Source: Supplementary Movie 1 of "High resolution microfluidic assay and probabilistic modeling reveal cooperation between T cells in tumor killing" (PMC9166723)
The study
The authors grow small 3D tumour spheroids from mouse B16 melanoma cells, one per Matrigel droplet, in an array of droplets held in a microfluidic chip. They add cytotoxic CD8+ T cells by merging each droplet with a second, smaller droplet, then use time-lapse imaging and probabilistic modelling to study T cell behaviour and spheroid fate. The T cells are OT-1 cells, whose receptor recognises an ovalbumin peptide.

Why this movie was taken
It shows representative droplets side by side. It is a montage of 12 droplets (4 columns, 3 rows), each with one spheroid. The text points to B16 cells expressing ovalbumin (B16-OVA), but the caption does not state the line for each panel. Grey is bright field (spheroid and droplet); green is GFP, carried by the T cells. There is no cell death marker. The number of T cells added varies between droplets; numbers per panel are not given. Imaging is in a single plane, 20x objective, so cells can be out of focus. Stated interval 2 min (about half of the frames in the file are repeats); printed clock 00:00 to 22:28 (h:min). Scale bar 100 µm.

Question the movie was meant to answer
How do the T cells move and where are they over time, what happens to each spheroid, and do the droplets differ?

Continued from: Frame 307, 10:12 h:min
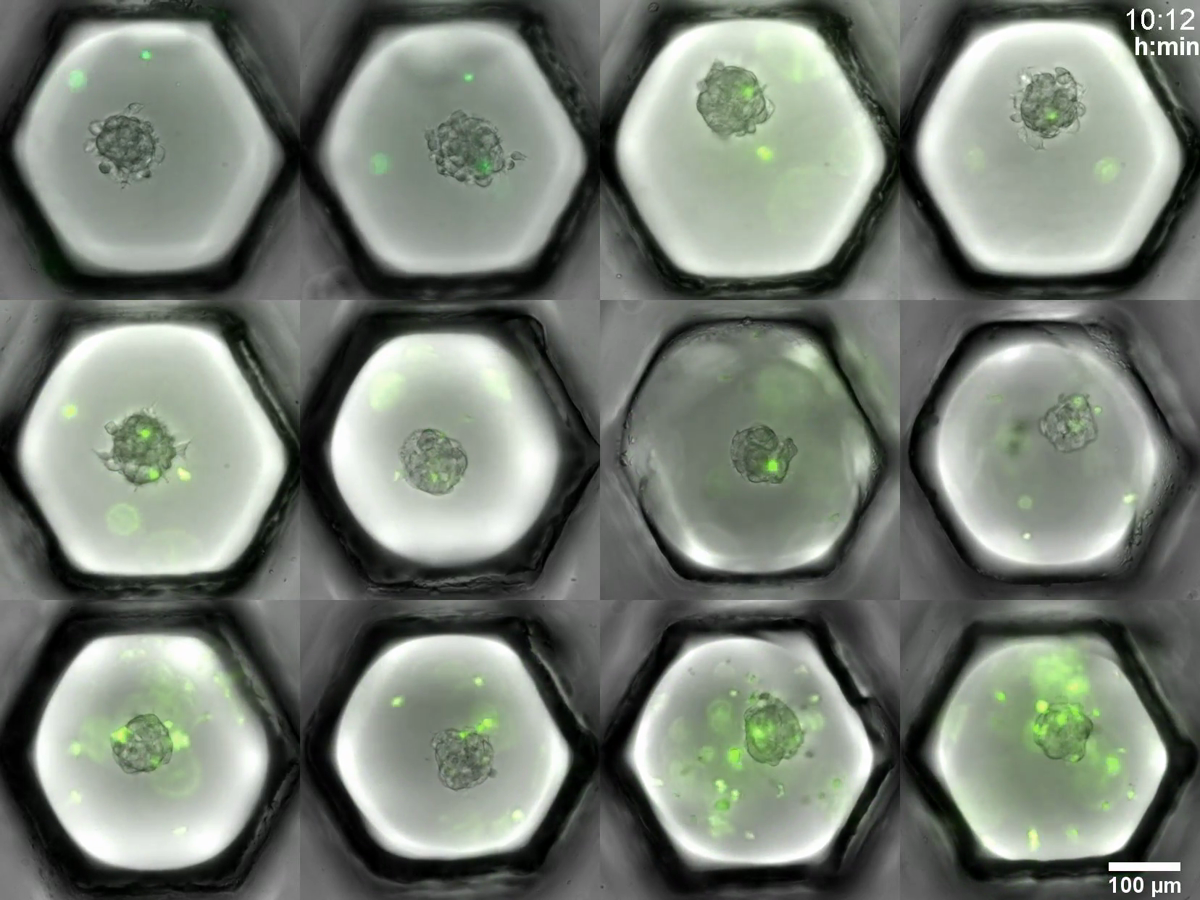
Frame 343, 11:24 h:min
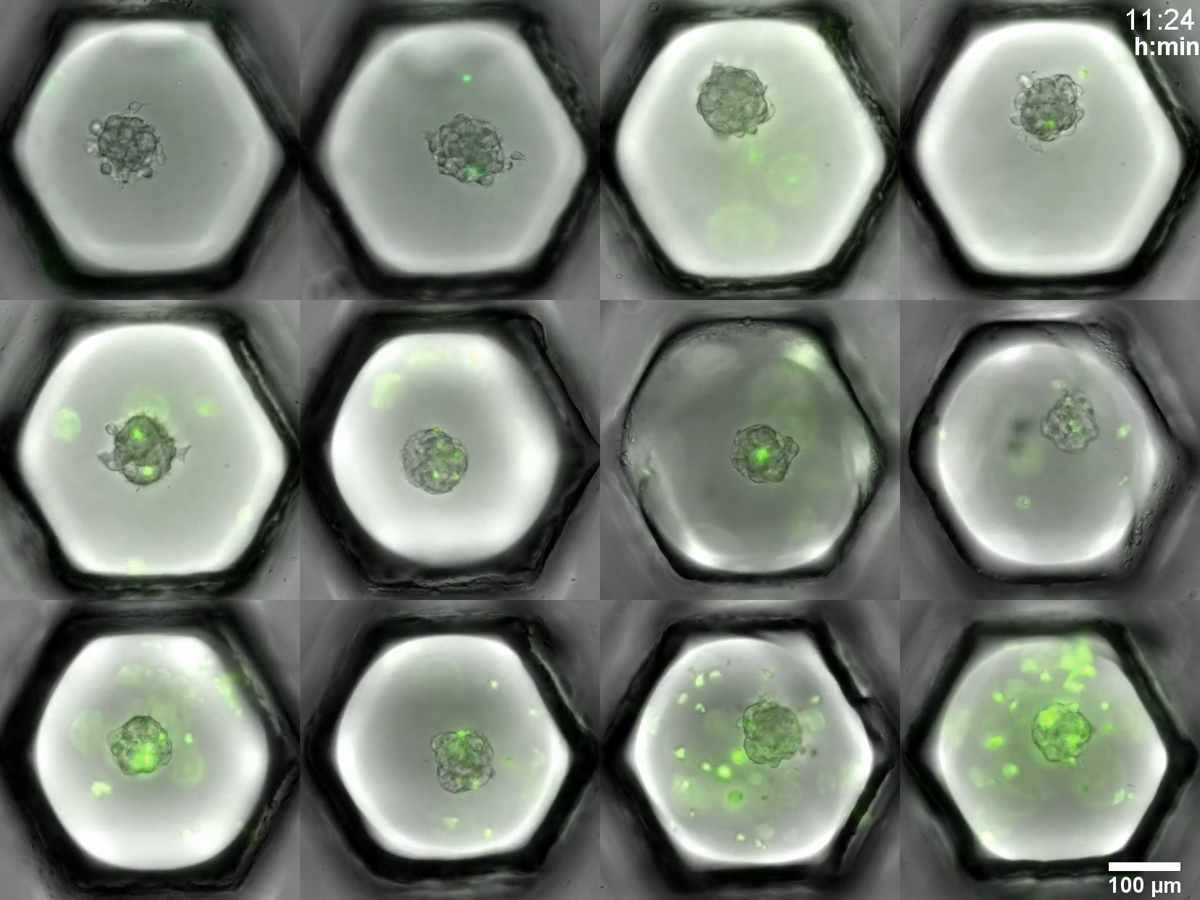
Across several droplets T cells are moving onto tumours, yet the tumours keep their cores together. In the third middle-row droplet, the notch narrows as the GFP signal travels from the lower edge, along the flank (10:48), to the middle of a rounder spheroid by 11:24. The loosening there was therefore reversible, and better explained by tumour-cell rearrangement or T cell crawling than by irreversible killing. The T cell stays but keeps moving, so this is prolonged contact rather than a fixed synapse; one focal plane cannot separate "in" from "over".

In the fourth middle-row droplet, patchy GFP persists over the tumour and a second small rounded body appears at its upper edge by about 10:48, so single cells may be starting to detach. In the first bottom-row droplet, GFP at both flanks shifts onto the tumour by 11:24, and several small GFP spots now lie over the second middle-row tumour. In the richest droplet, the cloud resolves into clumps while GFP strengthens on the spheroid from about 11:12, suggesting continuing exchange between clusters and tumour. Next door, T cells remain scattered and GFP on the tumour fades, so abundance still does not ensure retention. The third top-row tumour has lost its remaining GFP.

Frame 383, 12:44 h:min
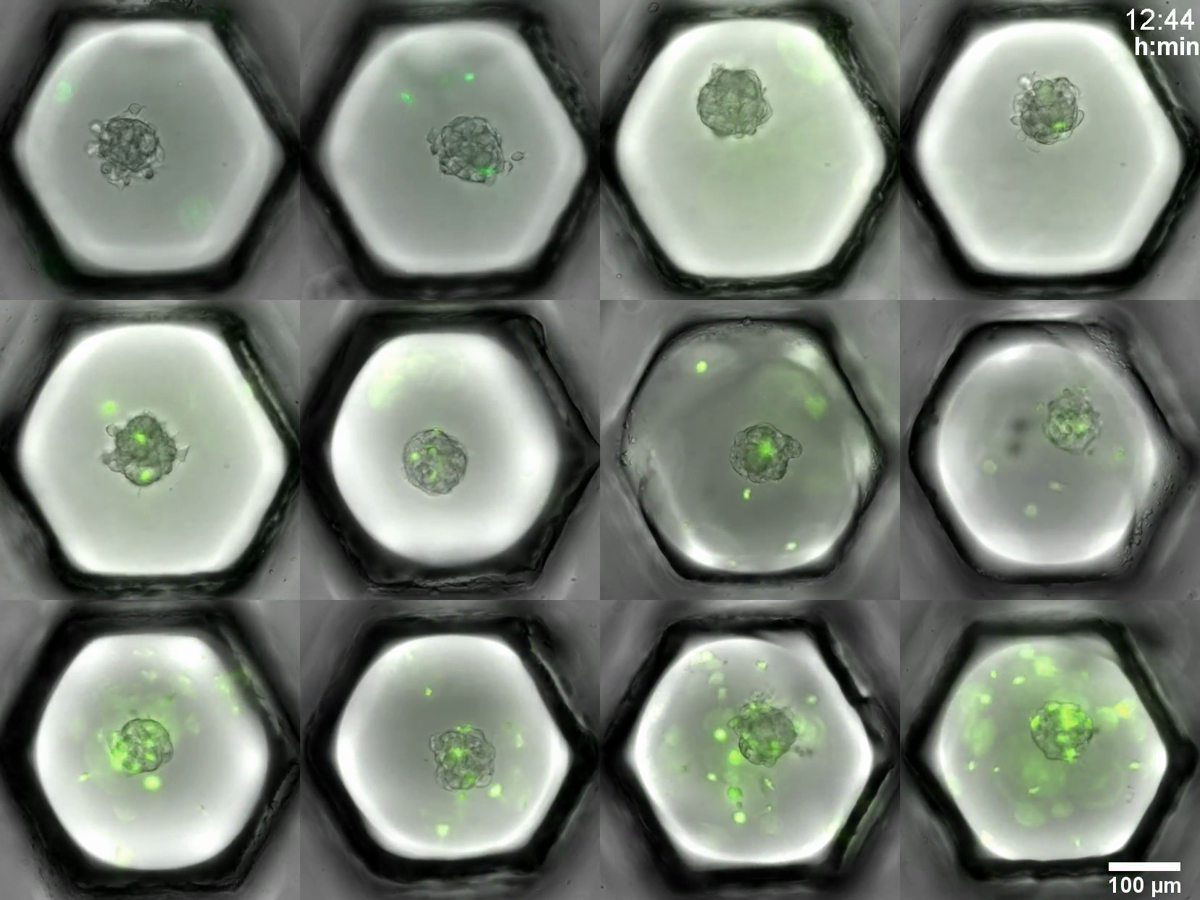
T cells are now being retained on several tumours as separate cells, while those in the gel keep searching. In the richest droplet, the broad GFP over the tumour resolves by 11:36 into bright, cell-sized spots, and these persist, rearranging, to 12:44, while the clumps near the margin spread out. Retention no longer tracks that swarm, which favours antigen-driven stopping on the tumour, though local adhesion could also hold cells there.

The fourth middle-row tumour gains GFP across its centre from about 12:00, and several small rounded bodies now ring its upper side (11:48–12:44). Tumour cells there are probably rounding up and starting to detach, ahead of droplets with far more T cells.

Retention is selective. In the third middle-row droplet, one GFP signal stays near the tumour's centre throughout, while other T cells approach its lower edge without joining it. In the second top-row droplet, a T cell touches the tumour around 12:28 and backs away by 12:44, although GFP persists on the opposite side.

Next door to the richest droplet, GFP builds on the tumour from about 12:04, its outline becomes rougher and small bodies lie above it, possibly early loosening. The first and third top-row tumours, without visible contact, remain intact.

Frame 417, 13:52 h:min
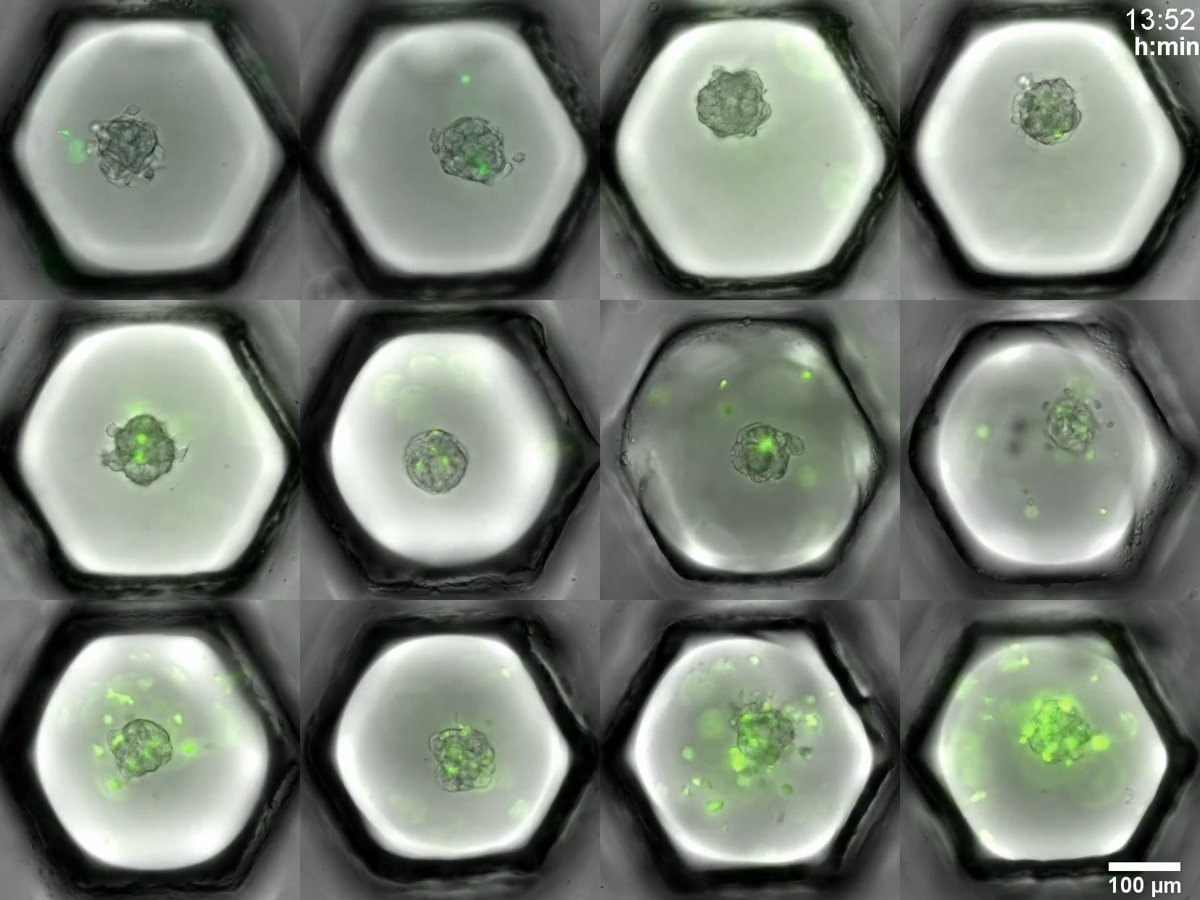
In the richest droplet, T cells are massing on the tumour again. From about 13:20 GFP spreads across the spheroid, and by 13:52 large clumps ring its flanks, almost hiding its outline, while GFP in the gel thins. Retained cells and T cell–T cell adhesion probably both contribute, so my separation of retention from swarming was too sharp.

Next door, T cells collect along the tumour's lower side, where its border becomes hard to trace, and small bodies lie around its upper edge. Around the fourth middle-row tumour, which carries diffuse GFP, small dark rounded bodies become more evident by 13:40–13:52. Both could be tumour cells rounding up and detaching after T cell attack, but debris or T cells with little GFP could look similar.

In the third middle-row droplet, a second T cell touches the upper edge at 13:20–13:28 and is gone by 13:40, while the central GFP persists: retention remains selective. T cells also approach the first top-row tumour by 13:52.

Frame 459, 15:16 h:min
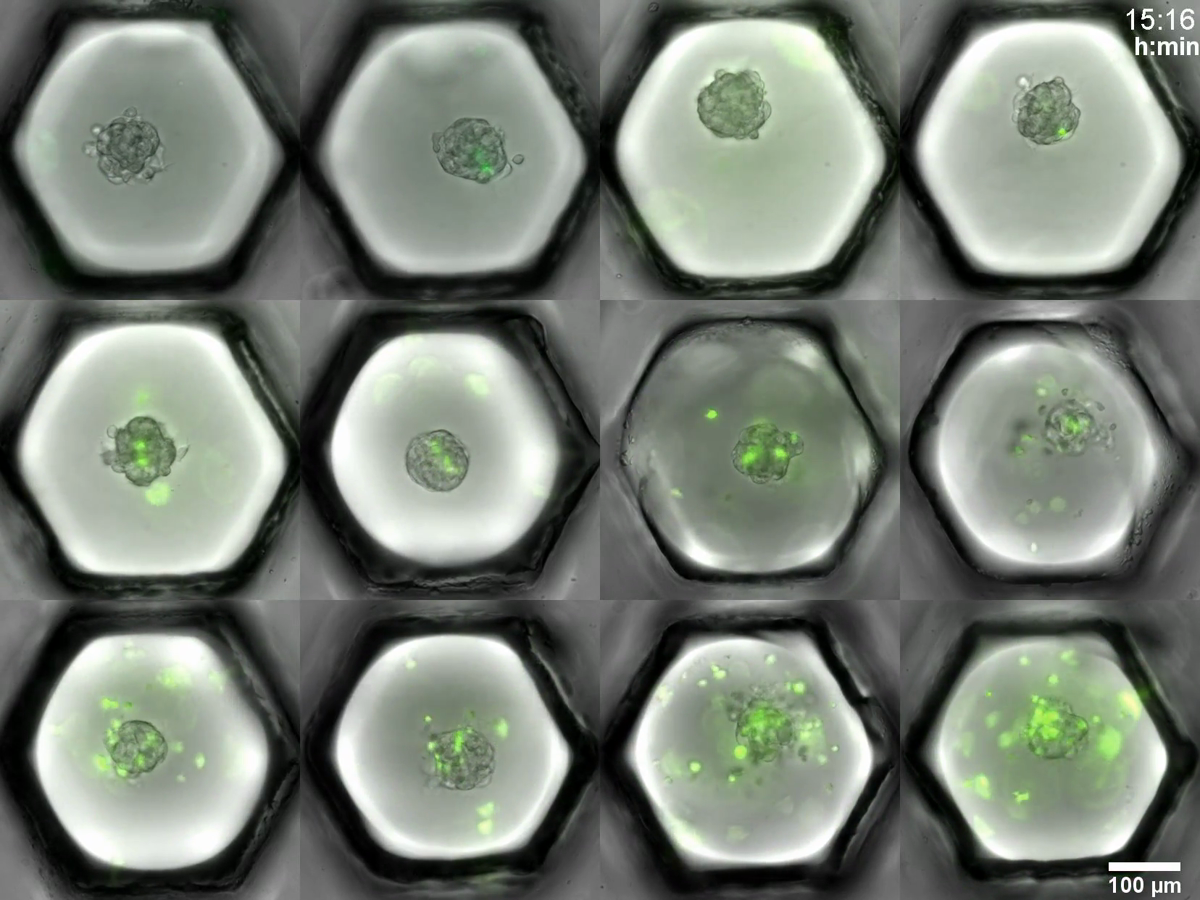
Tumours are now shedding cells, the strongest sign so far of effective killing. In the third bottom-row droplet, dark rounded bodies multiply around the T cell-laden spheroid from about 14:08, and by 15:16 much of its border is lost. The fourth middle-row tumour keeps GFP over its core inside a persistent ring of similar bodies. The second bottom-row tumour joins them: where T cells lie over it, its outline breaks into lobes, and pale bodies come away from one flank by about 15:04–15:16. Perforin and granzyme delivery would make tumour cells round up and detach, so attack is likelier than debris alone, though death itself is unmarked.

In the third middle-row droplet, new T cells approach from about 14:24, and by 15:04–15:16 several GFP spots lie on a more lobed tumour. Retention there is no longer limited to one signal; earlier contact may have promoted recruitment, but chance encounters would suffice.

In the richest droplet, the mass loosens again and exposes a spheroid that is still largely cohesive, so T cell number alone does not set the timing of breakup. T cells leave the first top-row tumour after brief contact.

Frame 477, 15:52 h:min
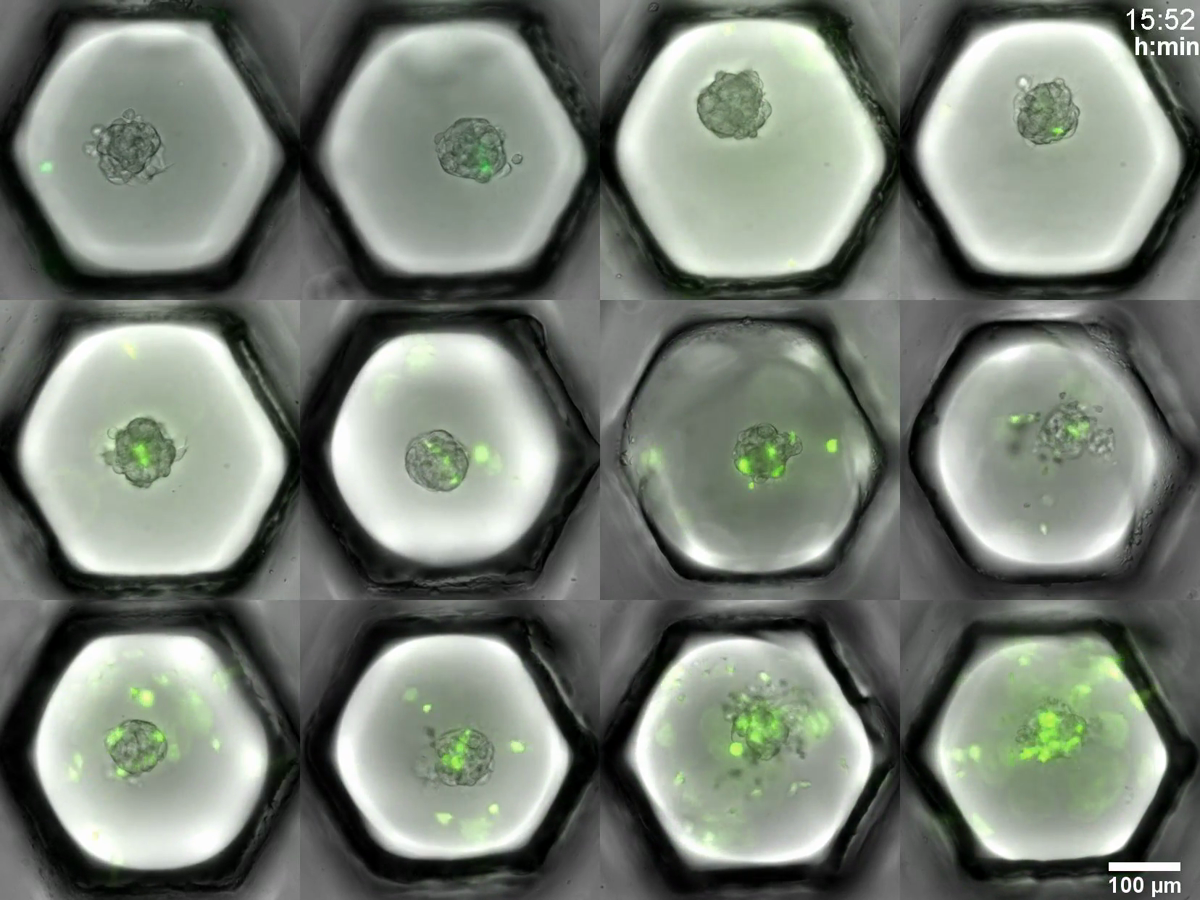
In the richest droplet, the last of the bottom row, T cells are massing on the tumour for a third time. GFP builds across the spheroid from about 15:28, becomes nearly continuous by 15:44 and, at 15:52, is concentrated on the lower side, while sharp T cells in the gel become fewer. The tumour's once clear border is now hard to trace, and small dark bodies lie along its upper edge. Antigen-driven attack may be starting to loosen it, although overlying T cells also hide the outline.

Shedding continues in the third bottom-row and fourth middle-row droplets. In the latter, rounded cells now spread from the flank away from the dark, out-of-focus bodies, while GFP remains over the core, supporting progressive loss of cohesion. In the second bottom-row droplet, dark bodies also peel off the upper flank from about 15:28, leaving a rounder T cell-laden core.

Retention remains local: several GFP spots stay on the third middle-row tumour while another T cell travels away through the gel. A T cell crosses the third top-row droplet without reaching its still intact tumour.

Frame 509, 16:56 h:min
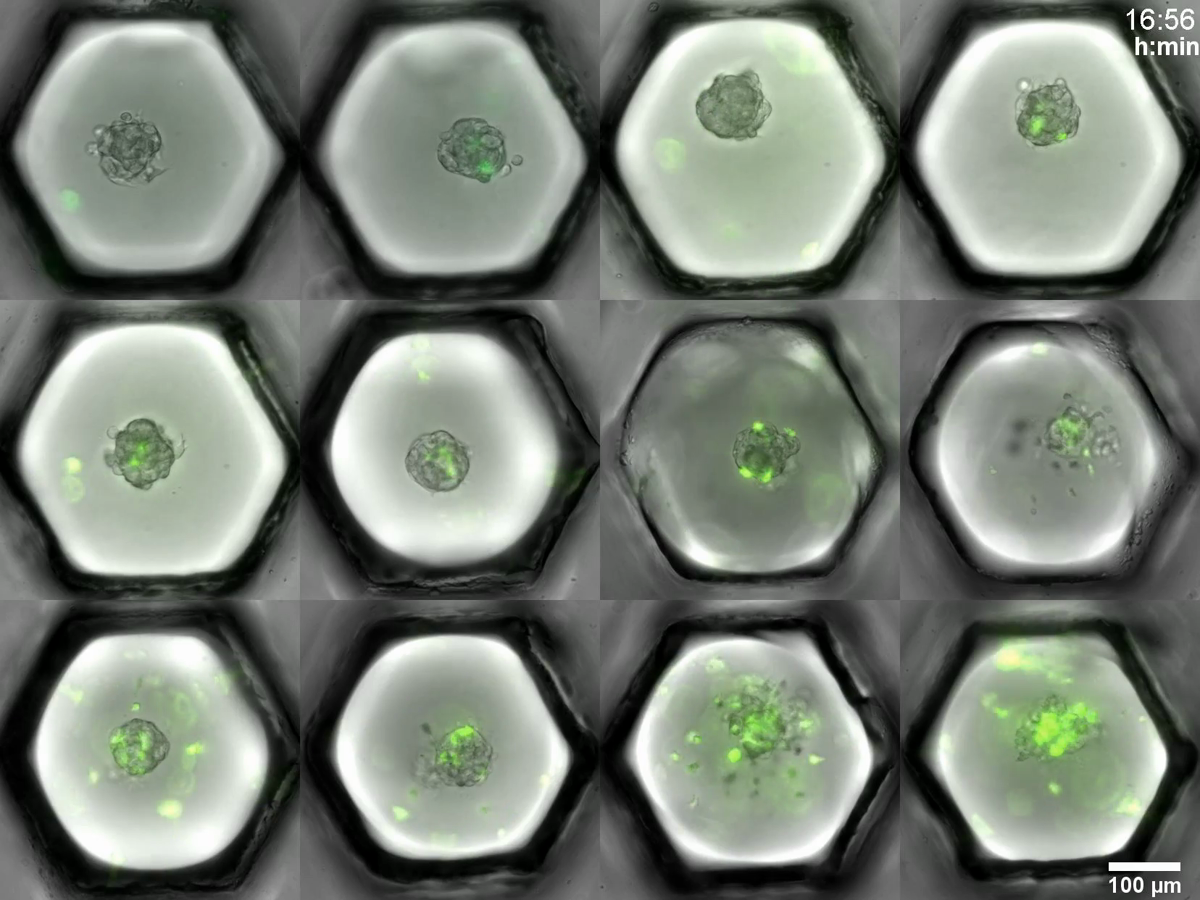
Contact is ending in two ways, capture and release. A T cell crosses the fourth top-row droplet from about 16:00, reaches the tumour's side by 16:24 and lies over it from 16:32 to 16:56, joining a GFP signal already there. Another reaches the third top-row tumour by 16:32, but by 16:56 only an out-of-focus cell lies in the gel nearby. Antigen-driven stopping may explain the first; the second probably received no lasting stop signal or passed above or below.

In the richest droplet, T cells stay massed on the tumour while others cluster near the upper margin from about 16:16 and start spreading by 16:56. Small bodies now fringe the tumour's flanks, strengthening the case that it is loosening, not merely hidden.

In the fourth middle-row droplet, separated rounded cells surround a smaller GFP-bearing core, consistent with continued killing, though death is unmarked. The third middle-row tumour keeps several T cells and its main body stays cohesive, but by 16:56 faint granular material, not there at 15:16, lies below it on the side where T cells sit. A few cells may have been lost there; material drifting into focus is an alternative.

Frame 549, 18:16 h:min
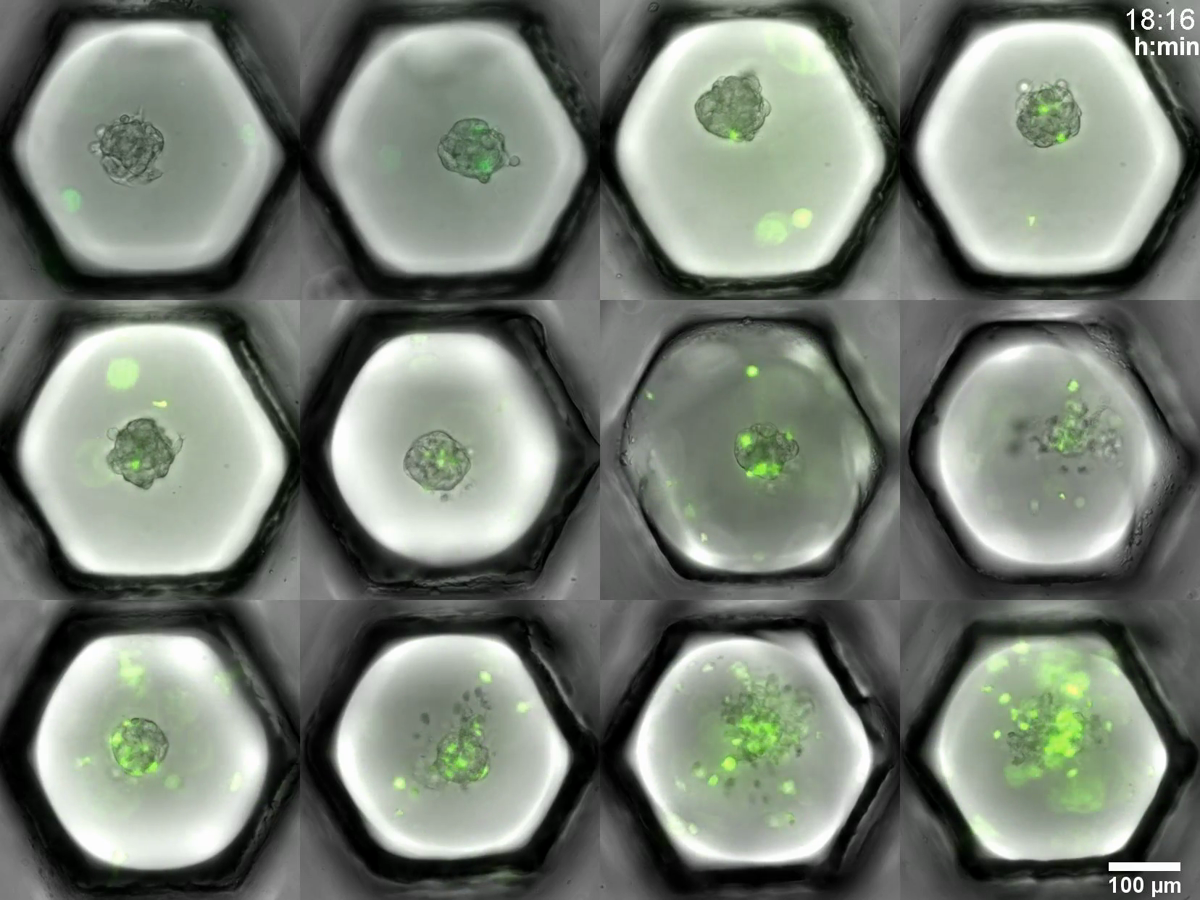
Killing, if that is what drives the shedding, is breaking up more of the tumours. In the second bottom-row droplet, where T cells had gathered, dark rounded bodies separate from the upper side from about 17:16 and form a loose trail by 18:16, beside a smaller, GFP-rich core. In the richest droplet, similar bodies emerge along the flank away from the main T cell mass, so its loosening is real. Attacked B16 cells probably round up and lose adhesion, while crawling T cells may help push them apart. The third bottom-row and fourth middle-row tumours keep dispersing.

Response still varies: the first bottom-row tumour carries many T cells yet its core stays compact, with only a few pale bodies beneath it. Hits may be too few: in other 3D work most single OT-1 contacts left B16-OVA cells alive, and killing needed several hits close together (PMC8410835). In the third middle-row droplet, a T cell steps off the upper edge at about 17:04, lingers some 20 µm away and is back on the tumour by 17:48, so release can be brief. A T cell crosses the gel to the third top-row tumour, touching its lower edge by about 18:00 and still there at 18:16, too briefly to call retention.

